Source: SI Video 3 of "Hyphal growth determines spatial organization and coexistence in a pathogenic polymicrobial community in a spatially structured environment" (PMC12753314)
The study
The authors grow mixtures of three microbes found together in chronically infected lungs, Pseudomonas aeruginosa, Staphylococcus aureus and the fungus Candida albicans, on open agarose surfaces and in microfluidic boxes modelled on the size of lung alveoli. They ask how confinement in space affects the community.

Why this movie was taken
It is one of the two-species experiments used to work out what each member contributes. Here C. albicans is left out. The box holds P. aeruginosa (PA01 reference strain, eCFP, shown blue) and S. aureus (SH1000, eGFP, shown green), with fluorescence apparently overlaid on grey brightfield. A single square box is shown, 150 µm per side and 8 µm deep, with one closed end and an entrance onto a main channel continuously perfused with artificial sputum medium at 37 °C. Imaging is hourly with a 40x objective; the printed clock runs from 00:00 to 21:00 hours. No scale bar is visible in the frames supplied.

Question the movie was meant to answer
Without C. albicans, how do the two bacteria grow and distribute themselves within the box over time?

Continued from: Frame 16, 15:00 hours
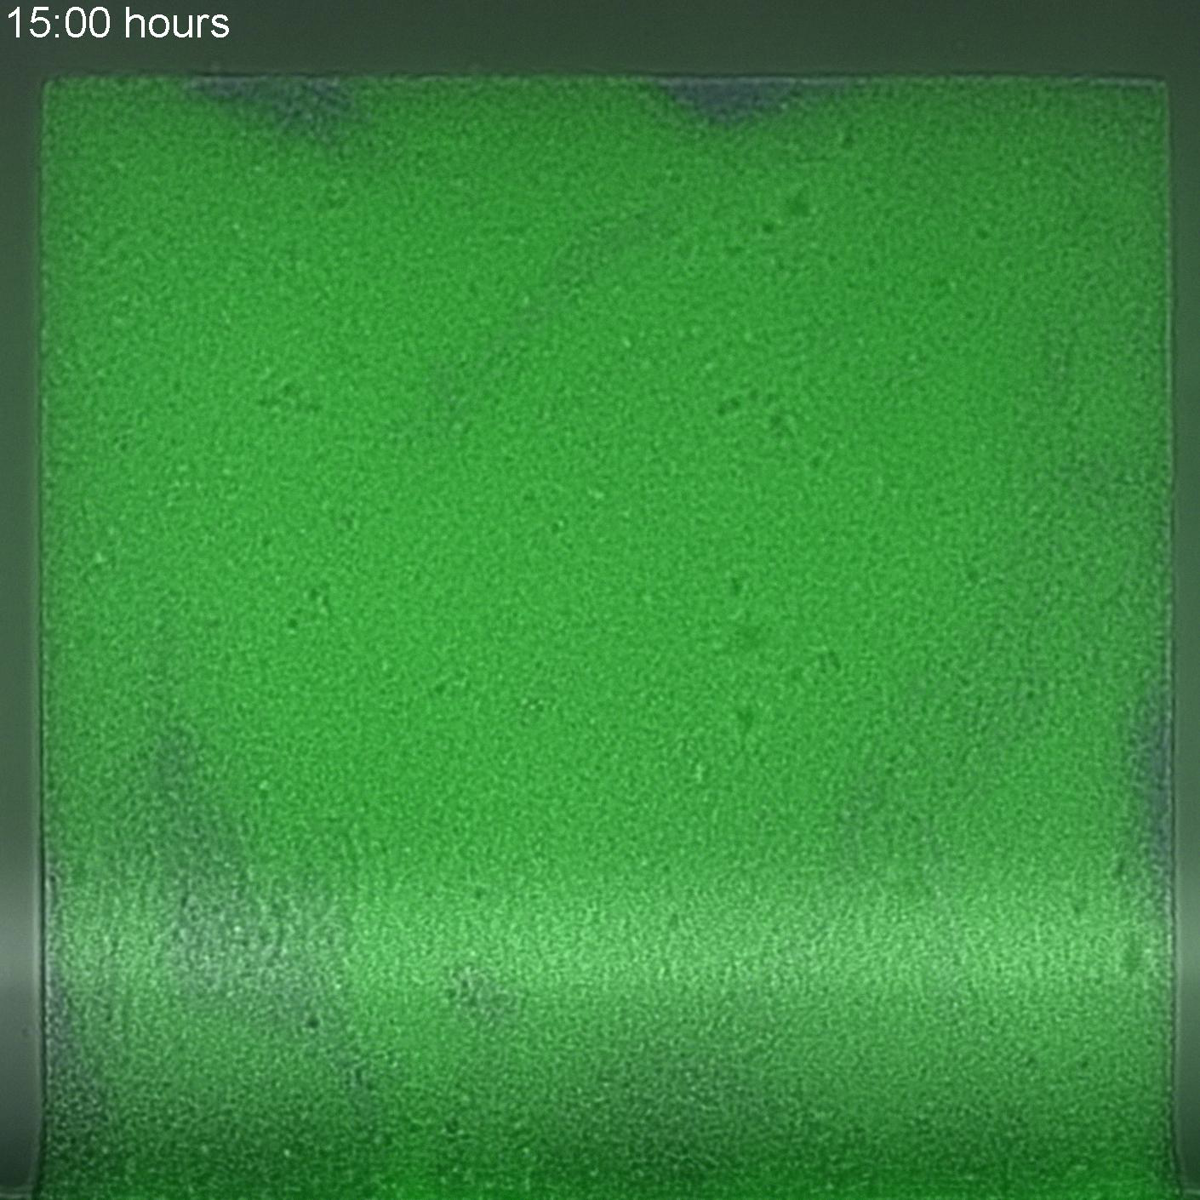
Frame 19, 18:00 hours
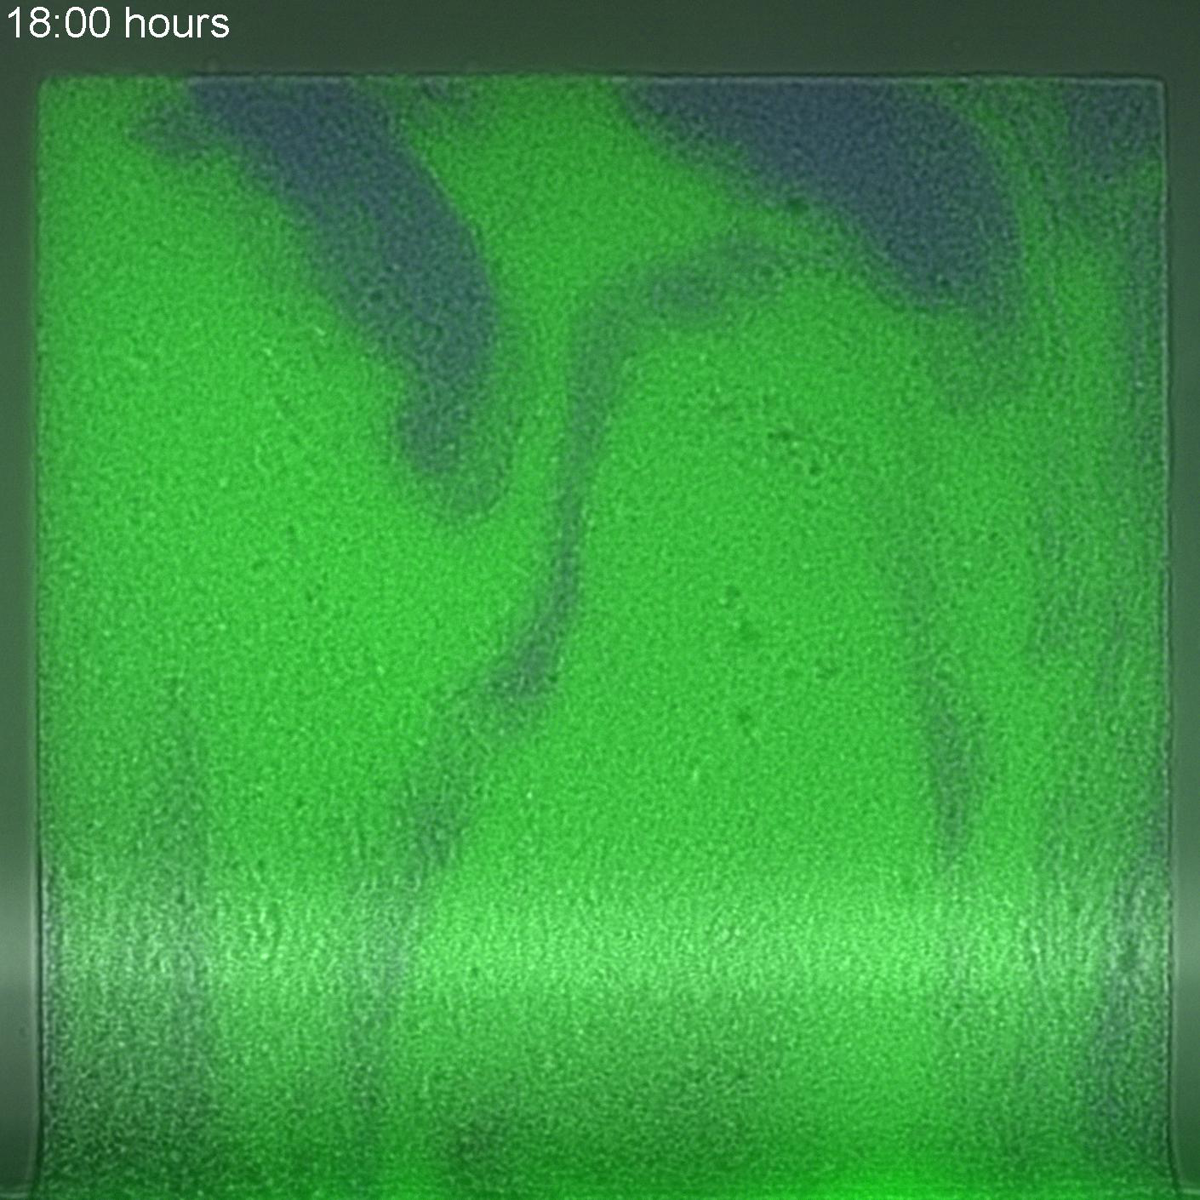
P. aeruginosa is now expanding strongly from the closed end, and the packed community is flowing toward the mouth. Together the two patches on the closed wall cover about 190 µm² at 15:00, then 320, 750 and 1,740 µm² by 18:00, by which time they are broad tongues. That is a near-doubling every hour. Steady division about once an hour could explain it, so food still reaches the deepest cells, although rods spreading through the depth may contribute.

Their position probably gives them the advantage: descendants of cells at the dead end push everything ahead outward, whereas cells near the mouth are pushed out. The tip of the longer tongue reaches 12, 24 and 52 µm from the closed wall at 16:00, 17:00 and 18:00, so it moves faster the farther out it lies, as expected when every layer behind it is dividing. A faint mid-box strand, probably mostly P. aeruginosa, lengthens each hour and nearly reaches the mouth by 18:00. Its stretching fits the same displacement, and its bends suggest uneven growth.

S. aureus is losing floor at the closed end, but its eGFP has brightened and stays strong beside the tongues. This favours displacement over widespread killing, without excluding lysis at the border.

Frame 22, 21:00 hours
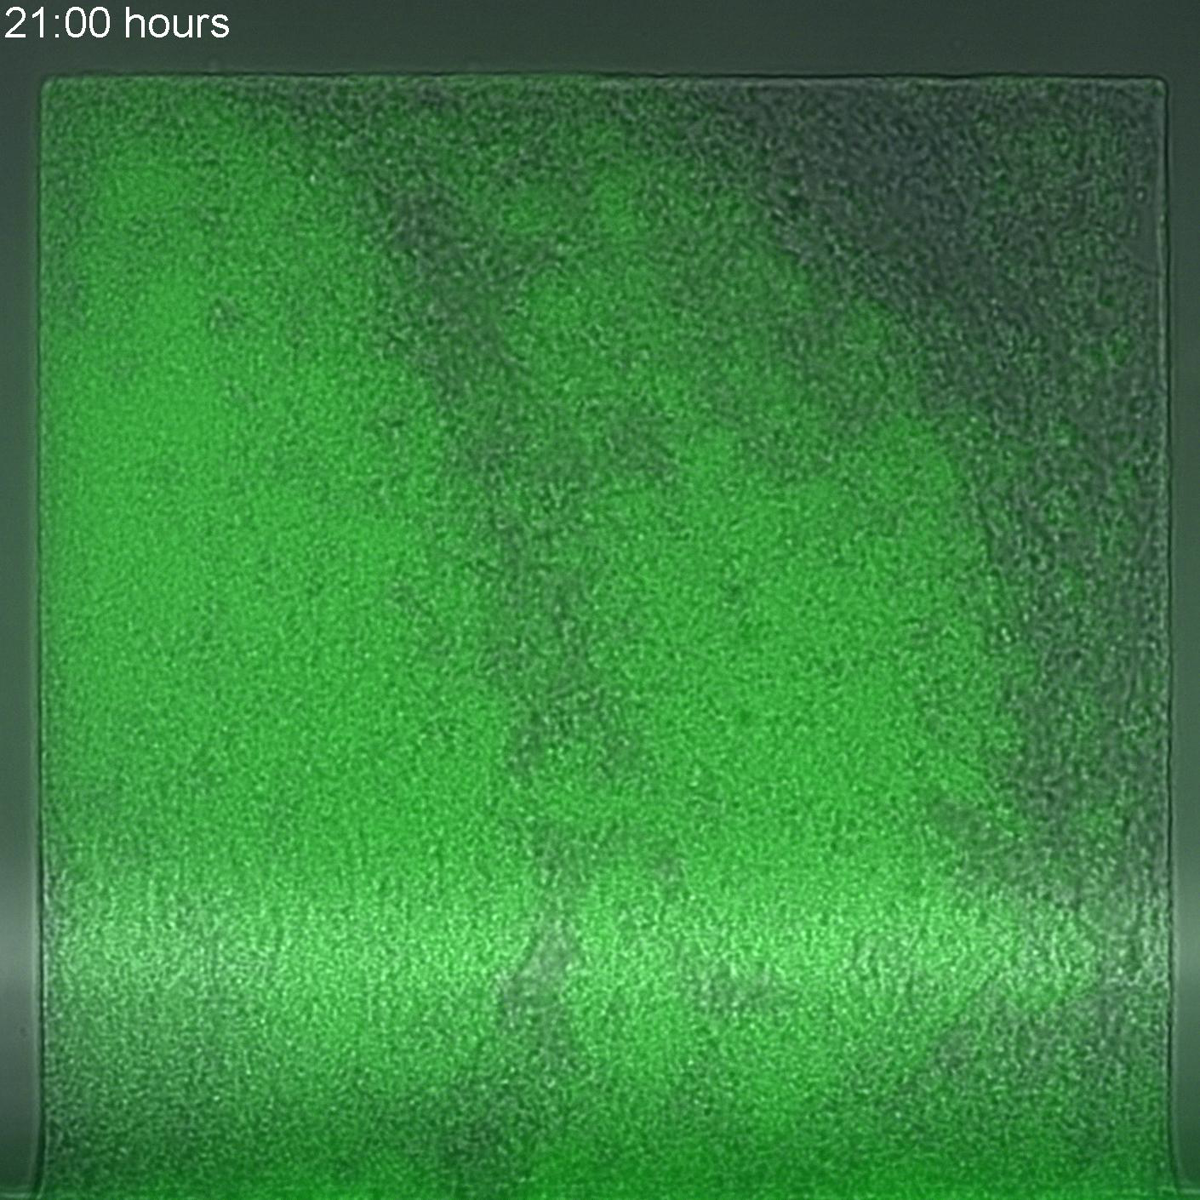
The community first keeps flowing outward, then within an hour loses its orderly layering and stops moving. By 19:00 P. aeruginosa growing at the closed end has sent one tongue down to merge with the mid-box strand and widened the other along the side wall, supporting growth-driven displacement toward the mouth.

By 20:00 the smooth borders have become speckled, with S. aureus scattered among the former P. aeruginosa domains. eCFP in the corner domain has fallen to under half, while eGFP in the S. aureus areas falls only slightly. Individual cells stand out more sharply, and by 21:00 a cell-free gap has opened along the side wall, so the layer has probably thinned and loosened. Division is too slow to remix it this way. Shedding into the channel, lysis or dispersal of P. aeruginosa could explain the loss, and rods crawling on their own could help the mixing: elsewhere they leave rafts and invade S. aureus colonies (PMC6910820). A focus change is unlikely to be the whole cause, because the walls stay sharp.

From 20:00 to 21:00 the pattern barely moves, where a tongue tip had earlier advanced tens of micrometres in an hour. Outward flow has therefore paused, either because packing no longer transmits pressure or because growth has slowed. eCFP dims further. S. aureus keeps the larger share of the box, with P. aeruginosa probably persisting in the corner, side band and central strand.

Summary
In a dead-end box fed only through its mouth, *S. aureus* and *P. aeruginosa* compete mainly for space, and growth probably turns the packed community into a slow flow toward the exit. From sparse, mixed seeding at 00:00, non-motile *S. aureus* formed pairs and tetrads by 03:00. It formed large aggregates by 06:00, probably by arrival and joining as well as dividing. Its main colony then roughly doubled in area each hour to 09:00, and *S. aureus* covered about nine-tenths of the floor by 12:00 and closed the layer by 14:00. *P. aeruginosa* stayed a minority, perhaps because its daughters left as swimmers, but rods that settled on the closed wall by 01:00 to 02:00 kept growing there. Once the box was full, pockets near the mouth shifted outward while those on the closed wall stayed. From 15:00 to 18:00 the closed-wall pockets nearly doubled in area each hour and became long tongues, displacing *S. aureus*. By 20:00 the smooth borders had become speckled and eCFP had more than halved, probably because part of the layer was lost or loosened, and from 20:00 to 21:00 the pattern hardly moved. At 21:00 both species remained, with *S. aureus* holding the larger share.

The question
Without *C. albicans*, *S. aureus* grows as clusters that merge and fill the box, while *P. aeruginosa* persists in patches and expands late from the closed end. They coexist for 21 hours, mostly in separate domains, without visible clearing of *S. aureus*. The movie answers the distribution question clearly for this box: 06:00 and 12:00 show *S. aureus* spreading, 15:00 the filled box with *P. aeruginosa* pockets, 18:00 the tongues, and 21:00 the blurred domains. It answers growth only partly, because depth, cell loss and faint eCFP hide true numbers. One box cannot show how typical this is. In the paper's companion box with *mexT*-frameshift *P. aeruginosa*, *S. aureus* was reduced to a few clumps by 09:00, but that box was seeded far more densely, so strain and density cannot be separated.

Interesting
1. Position may decide which lineages last. The late *P. aeruginosa* domains lie where rods settled on the closed wall by 01:00 to 02:00, while the patch near the mouth at 15:00 is largely gone by 21:00. Dead-end descendants may push others out. In the companion box, *S. aureus* clumps likewise ride outward to the mouth. Better growth in low oxygen is an alternative, but eCFP, like other GFP relatives, needs oxygen to mature (PMC10623331), so its strength there argues against a fully anoxic dead end. Moderately sure. Test by tracking flow, seeding each species at known depths, and using two-colour *P. aeruginosa* alone.

2. The outward flow seems to stop once the layer loosens: a tongue tip advanced about 28 µm between 17:00 and 18:00, yet the pattern shifts hardly at all from 20:00 to 21:00. Lost packing would release the pressure; slowed growth would remove its source. Fairly sure of the stop, unsure of the cause. Test by following cells every minute and measuring division directly.

3. The packed layer was redrawn within an hour, between 19:00 and 20:00, with eCFP falling far more than eGFP. Partial detachment could reset spatial order, while *P. aeruginosa* dispersal or lysis would explain the unequal loss. Fairly sure of the rearrangement, unsure of the cause. Test with minute-scale imaging, a dead-cell stain, collected outflow, and a pilus-deficient *P. aeruginosa*.

